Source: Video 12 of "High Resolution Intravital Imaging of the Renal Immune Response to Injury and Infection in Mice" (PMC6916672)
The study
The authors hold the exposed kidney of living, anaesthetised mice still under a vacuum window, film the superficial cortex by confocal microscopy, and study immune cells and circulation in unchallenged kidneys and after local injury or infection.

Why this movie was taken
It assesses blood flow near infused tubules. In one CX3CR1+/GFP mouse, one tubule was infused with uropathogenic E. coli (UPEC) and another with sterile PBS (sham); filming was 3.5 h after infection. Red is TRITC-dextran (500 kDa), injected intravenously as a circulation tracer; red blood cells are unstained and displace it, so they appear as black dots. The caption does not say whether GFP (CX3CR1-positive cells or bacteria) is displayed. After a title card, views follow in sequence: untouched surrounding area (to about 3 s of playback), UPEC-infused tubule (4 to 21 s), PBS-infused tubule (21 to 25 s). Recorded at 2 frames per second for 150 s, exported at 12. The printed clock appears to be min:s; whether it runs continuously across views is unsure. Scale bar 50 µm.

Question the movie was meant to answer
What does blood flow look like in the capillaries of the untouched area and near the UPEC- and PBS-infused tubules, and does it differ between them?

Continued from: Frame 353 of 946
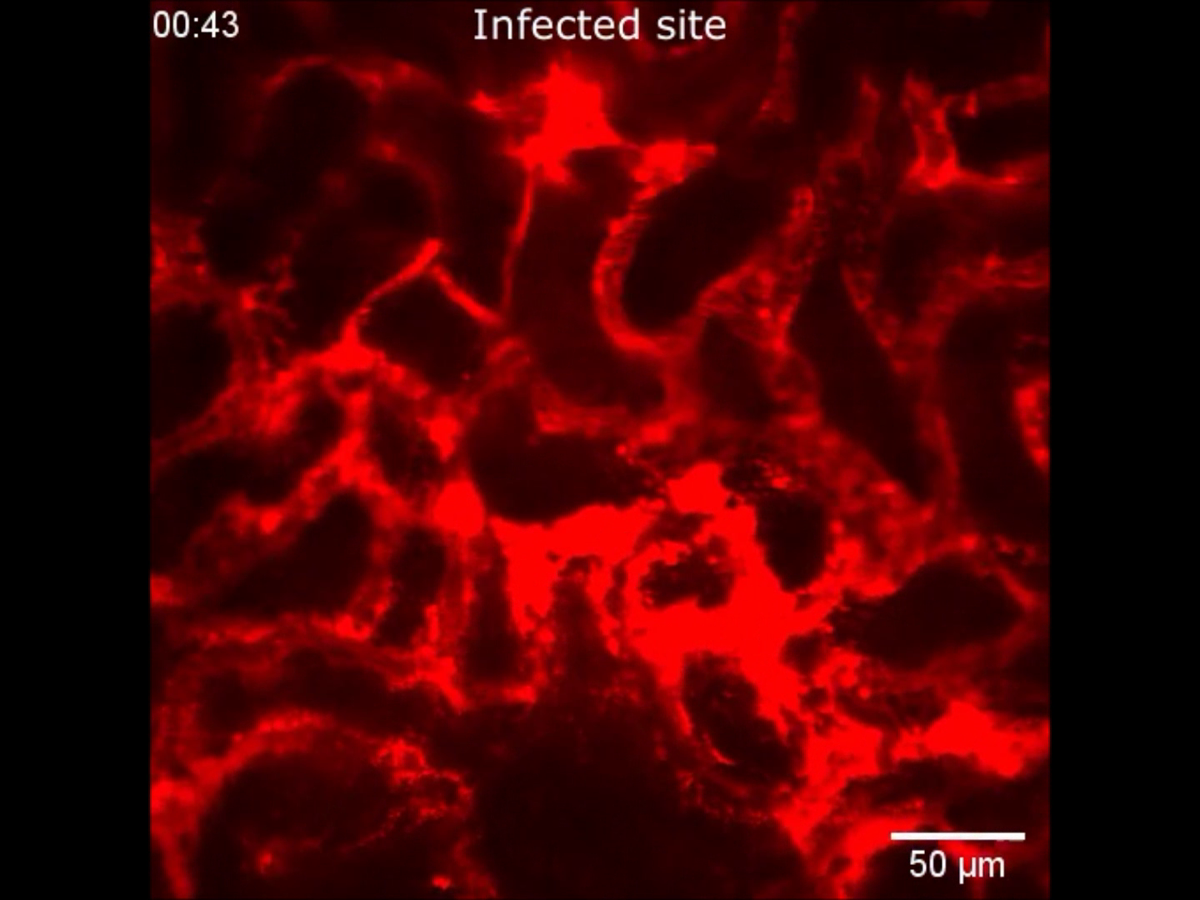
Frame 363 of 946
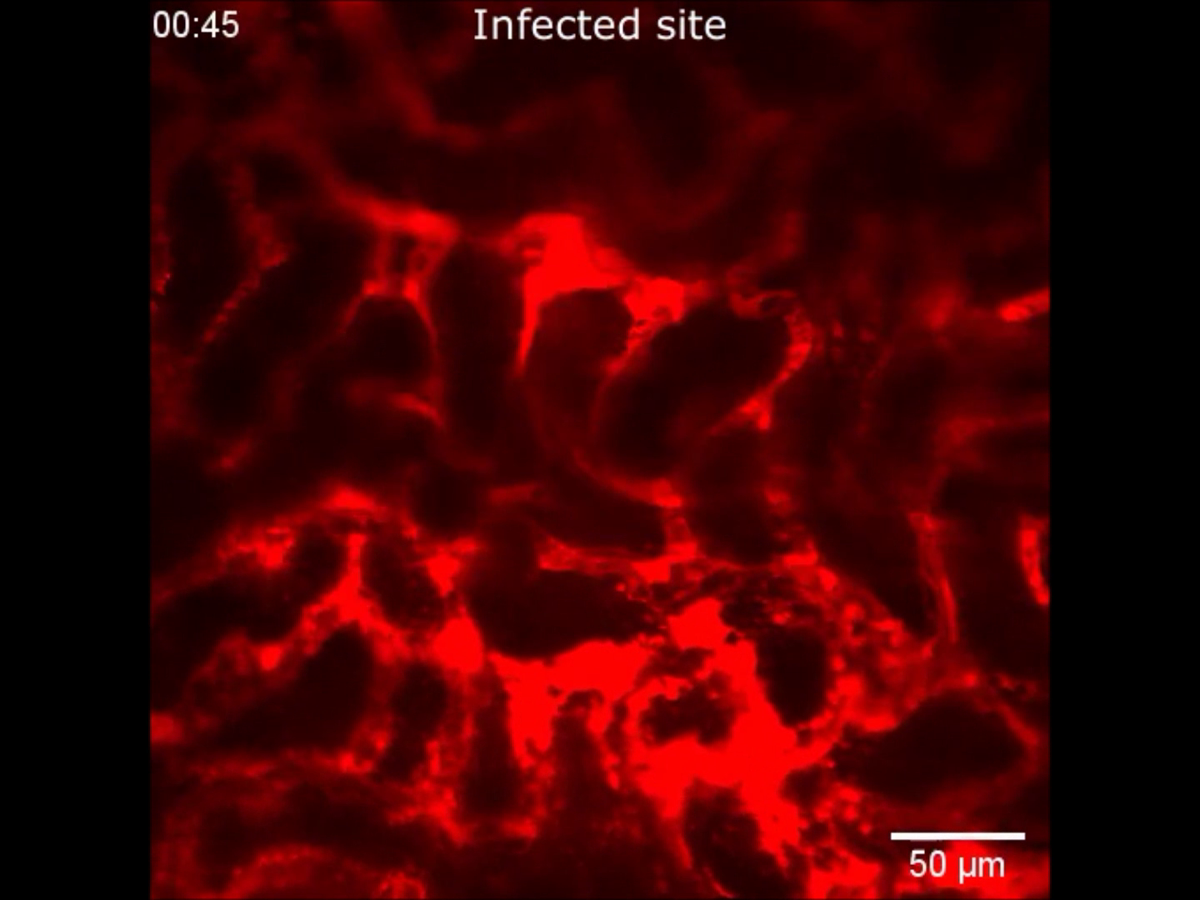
The stopped blood at the infected core stays stopped for another 2 s. The dextran pools and the dark specks beside the uppermost one slide along with the panning tissue in an unchanged arrangement, again as packed red cells would. The pools are too bright to show cells moving inside them, so the evidence for stasis comes from their margins and the speckled tissue.

Outside the core, capillaries fade and others sharpen because the focal plane shifts, so this is not a loss of perfusion. In the new plane, a smooth, plasma-filled capillary runs between tubules only about 30 µm from the pools, making the boundary of vessel failure narrower than the 50 µm noted earlier, at least at this depth. Whether red cells move in it remains unproven.

The star-shaped patch now tapers into smooth capillary-like branches, which favours a venule or vessel junction over a separate leak. The newly exposed tissue beyond it is too blurred to judge.

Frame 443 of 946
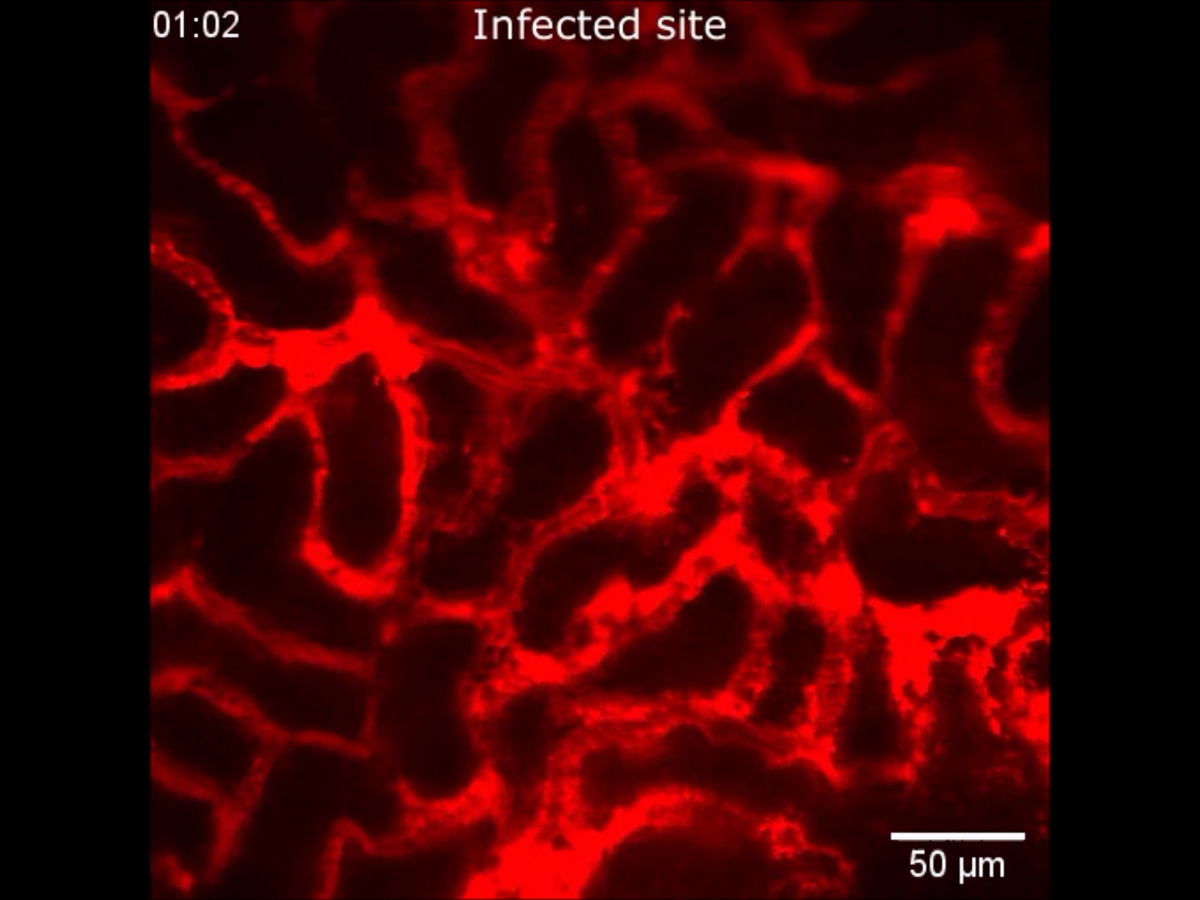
The infected site's circulatory damage gives way to an open capillary network on this side, where blood is probably still flowing. As the stage pans away from the core, plasma-filled capillaries come into view looping around tubules with smooth outlines. Fine lengthwise streaks mark a vessel running into a bright junction roughly 200 µm from the main pools, as red cells smeared while moving would produce, although its speed and direction cannot be read.

The damage does not end in a neat ring. Broad, ragged dextran follows the spaces between tubules to about 140 µm from the main pools on this side, whereas smooth capillaries lay within 30 µm elsewhere. Leaked plasma may track along the interstitium, or some of these patches may be dilated vessels that still carry blood. The new junction's smooth branches further support reading the earlier star-shaped patch as a venule or vessel junction.

The core pools keep their shapes while in view, through a temporary loss of focus, so neither renewed flow nor spreading leakage is evident.

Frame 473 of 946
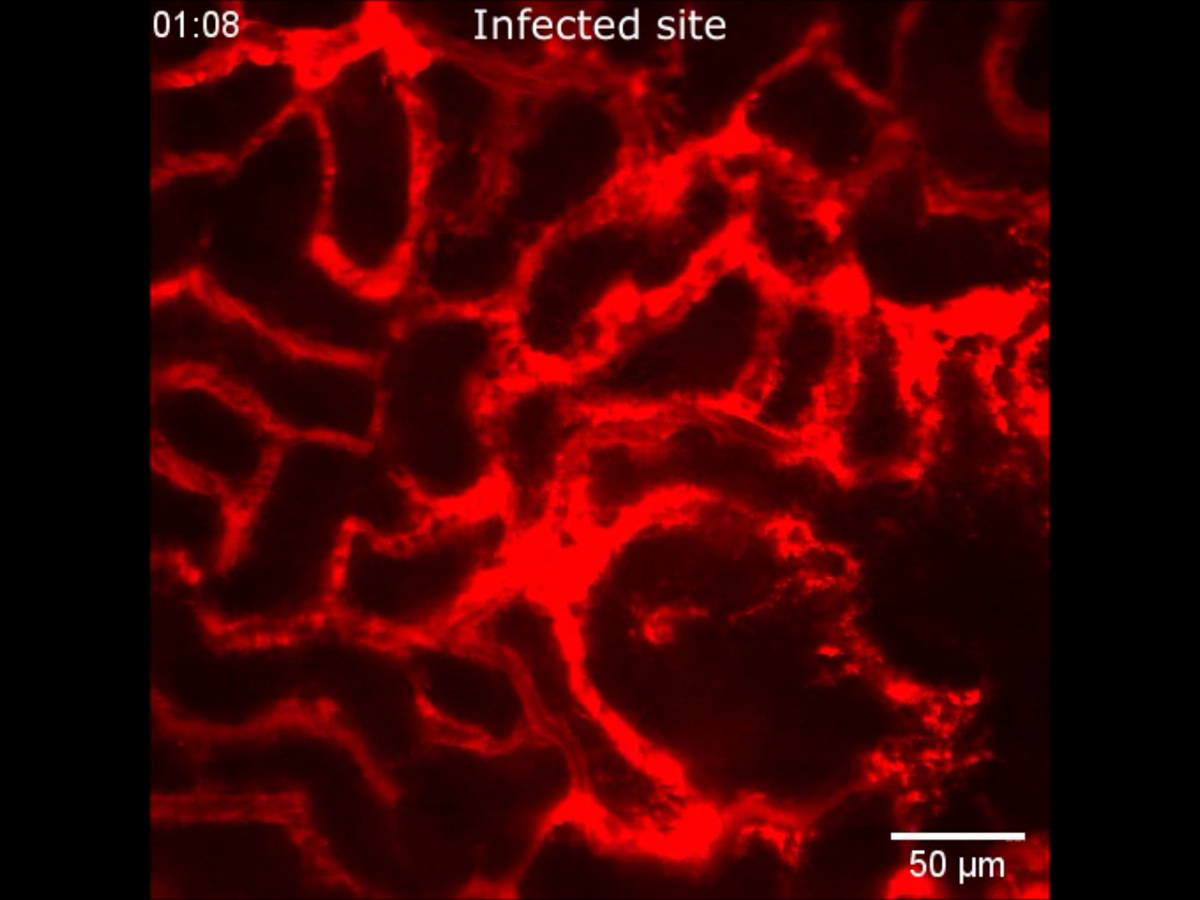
The infected site's vascular failure reaches farther than the 80-90 µm core noted earlier. As the stage pans on, a second tracer-poor area, rounded and about 100 µm across, comes into view beside the first, separated from it only by granular dextran fragments. Those fragments, and a hooked thread of tracer inside the rounded area, keep their arrangement once exposed, so they probably mark clotted or partly closed capillaries. The area could be one swollen tubule, perhaps the infused one, but the internal thread also fits several tubules whose intervening capillaries have shut.

Its opposite side is bordered by a smooth, plasma-filled vessel joining a broad junction. Between this area and the leaky pools, lengthwise streaks in another vessel change over about 6 s while the fragments do not, suggesting that red cells still pass within tens of micrometres of stopped blood. Focus also shifts, so this is not proof. The pools do not visibly spread.

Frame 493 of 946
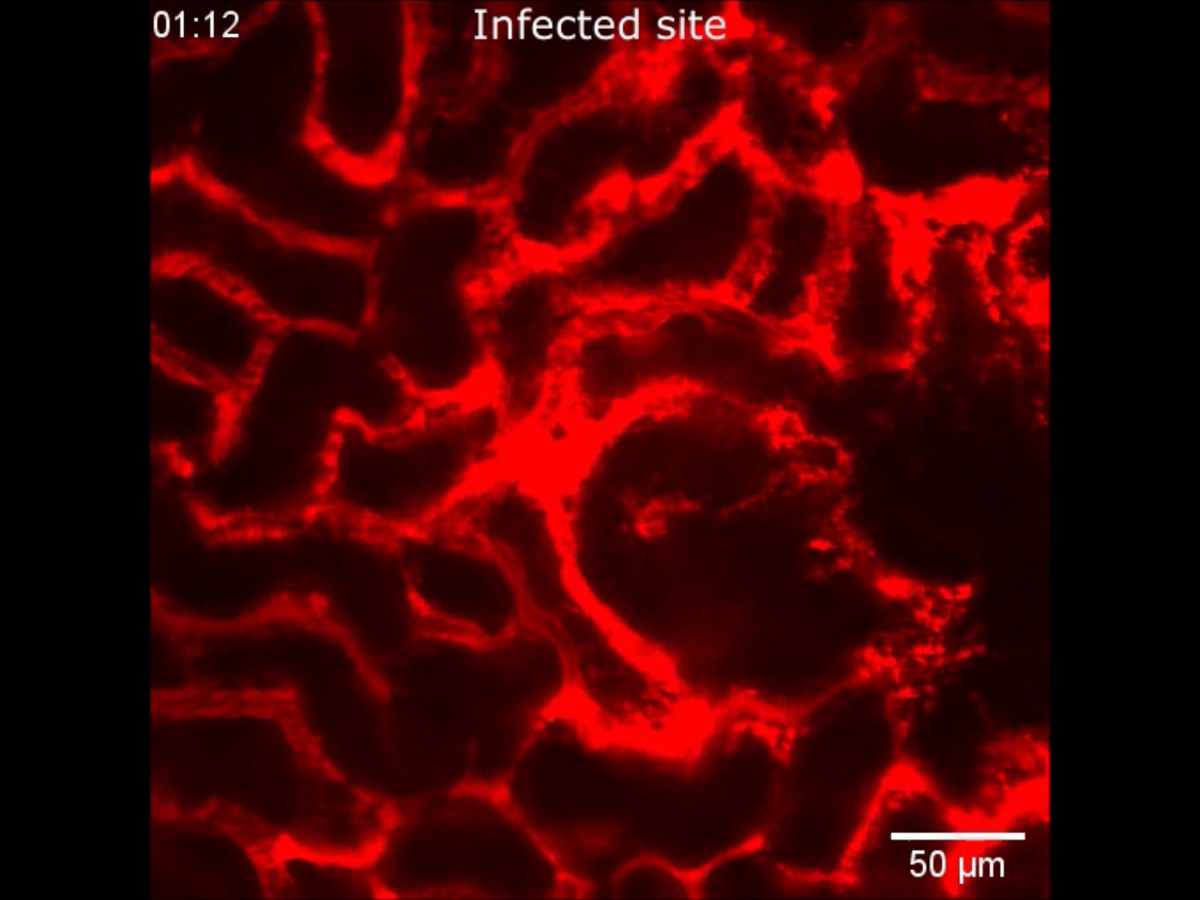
Blood is probably still moving through capillaries within about 25-30 µm of vessels that have stopped. Between dips in focus, the tissue returns to nearly the same plane, and the streaks in the arched vessel above the rounded tracer-poor area differ each time, as do the crossbands in a short capillary beside the leaky pool. The granular fragments and the hooked thread come back in the same arrangement over these 4 s. Because focus affects both alike, this makes red-cell replacement in the first group and stasis in the second more convincing, though speed and direction remain unreadable.

The failed region is also closed off on its far side: the pan exposes a thin, continuous, plasma-filled mesh around tubules roughly 50 µm beyond the rounded area. Such patchwork suggests local plugging of individual capillaries, with connected branches probably carrying blood around them. A ragged, mottled bright patch nearby could be another leak or a venule. The known pools do not visibly spread.

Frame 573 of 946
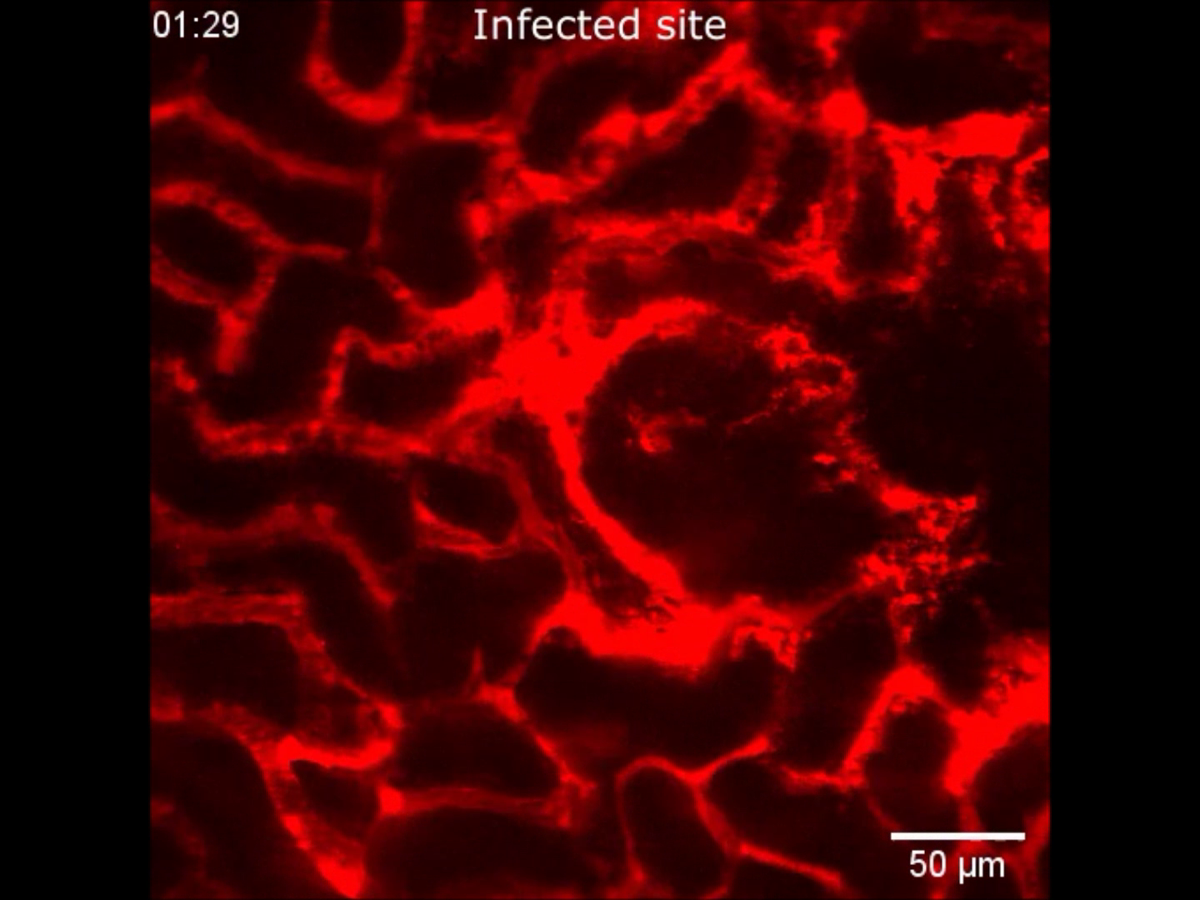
The infected core shows no recovery over these 17 s, and a near-steady stretch separates moving from stopped blood more cleanly than before. From about 01:23 to 01:27 the tissue barely moves and focus hardly changes. The granular fragments and hooked thread keep the same fine pattern throughout, as clots or packed red cells would. In the arched vessel beside the rounded area, and in the limb that descends from it into the bright junction, streaks and crossbands change from frame to frame. Red cells are therefore very probably passing there, and focus cannot explain the difference. Dark specks at the lower junction keep their places like the fragments, so flow along this border is uneven.

In the other plane, a smooth plasma-filled vessel still curves around the rounded area while its interior stays dark. This slightly favours one swollen tubule, perhaps the infused one, displacing the vessels around it, although capillary shutdown remains possible.

As the stage pans on, smooth, plasma-filled capillaries appear roughly 50 µm beyond the lower border, including narrow branches around tubules, so the failure stays bounded here too. Ragged dextran lies nearby, but visible pools do not clearly spread.

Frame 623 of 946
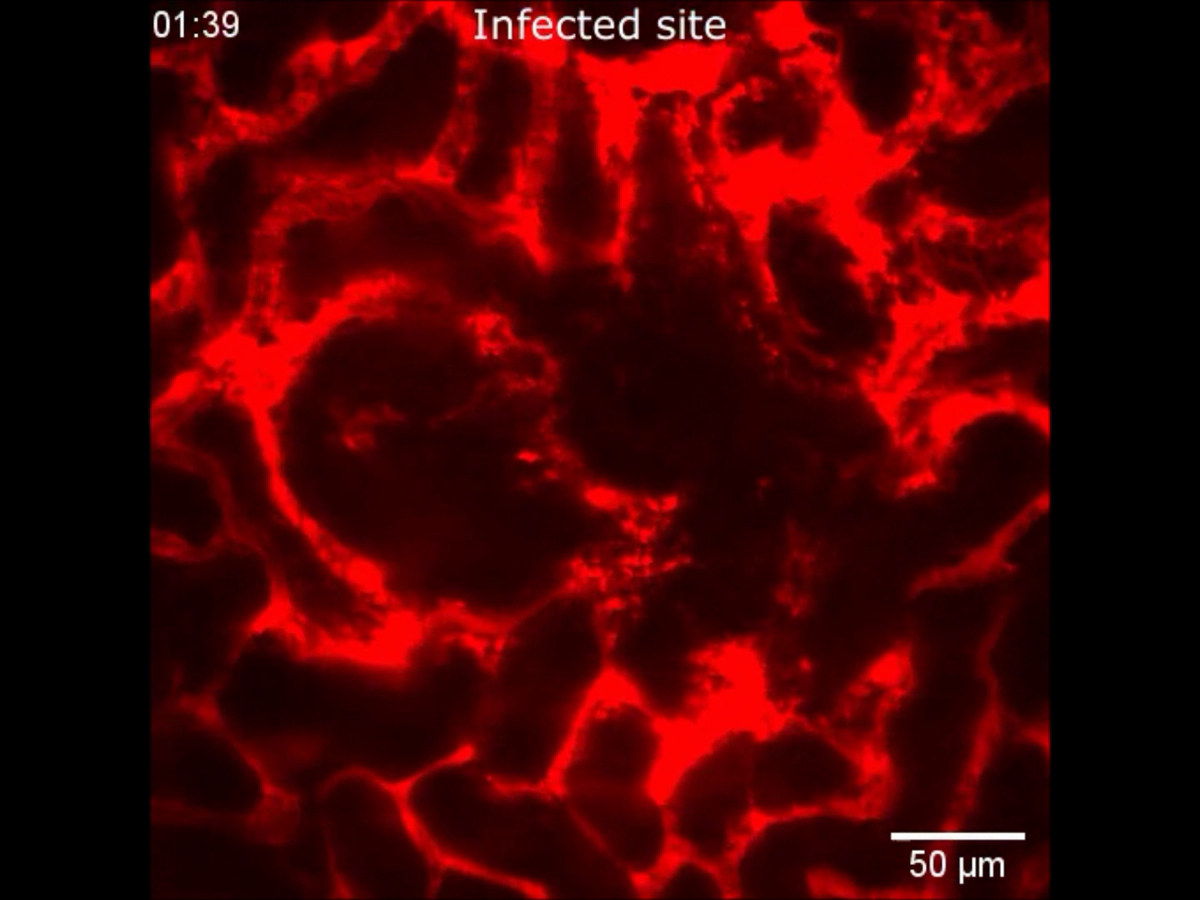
The infected site now looks like a blocked centre with a leaky rim. The returning pan places both tracer-poor areas in one view, and together they span roughly 230 by 130 µm, with ragged dextran pools on two opposite sides. Plasma probably reached this margin through neighbouring perfused capillaries and escaped through damaged endothelium before filming, because the pools show no growth. The vessels inside are plugged or compressed. The tubules there are probably short of oxygen: in rat tubules infused with UPEC, local oxygen fell to zero and capillaries clotted within 3-4 h, which helped confine the bacteria (PMC3044688).

The core is as dark as when it was first seen, about a minute earlier. The granular fragments and hooked thread hold their arrangement over these 10 s, and so does a newly exposed, faint beaded strand inside the core, perhaps a partly filled, stopped capillary. The dark specks at the lower junction also keep their places through several views, strengthening the suggestion of stalled red cells there. Capillaries on the newly exposed far side are smooth, so the failure remains bounded, though their flow is unproven.

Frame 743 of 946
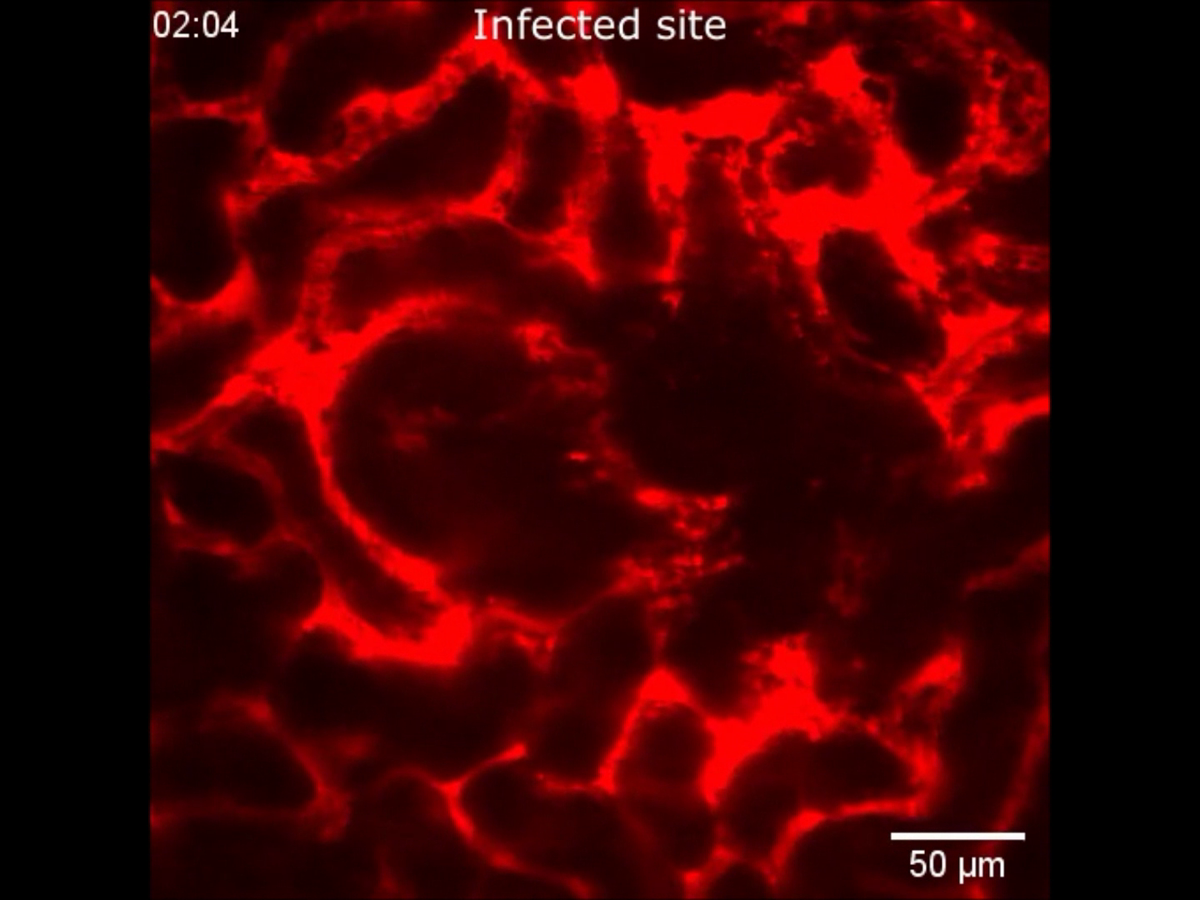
The infected core remains without blood flow for another 25 s, and its failure appears to be a volume rather than a single layer. While the tissue holds almost steady sideways, the focal plane repeatedly shifts, and no plasma-filled vessel crosses the centre at any depth seen. In one plane the granular fragments nearly vanish and smooth vessels outline the border; in the most different, dim plane the two tracer-poor areas merge into one dark zone about 200 µm across. Lost signal probably adds to that darkness, but the fragments seem confined to a thin layer, perhaps remnants of plugged capillaries beside a swollen tubule or its coils.

Each return to the original plane restores the same fragments, and the pools keep their outlines, so neither reopening nor spreading leakage is evident. The arched border vessel alternates between specks and lengthwise streaks, again suggesting that red cells still pass there, although focus contributes. The PBS site is still needed to separate infection from puncture.

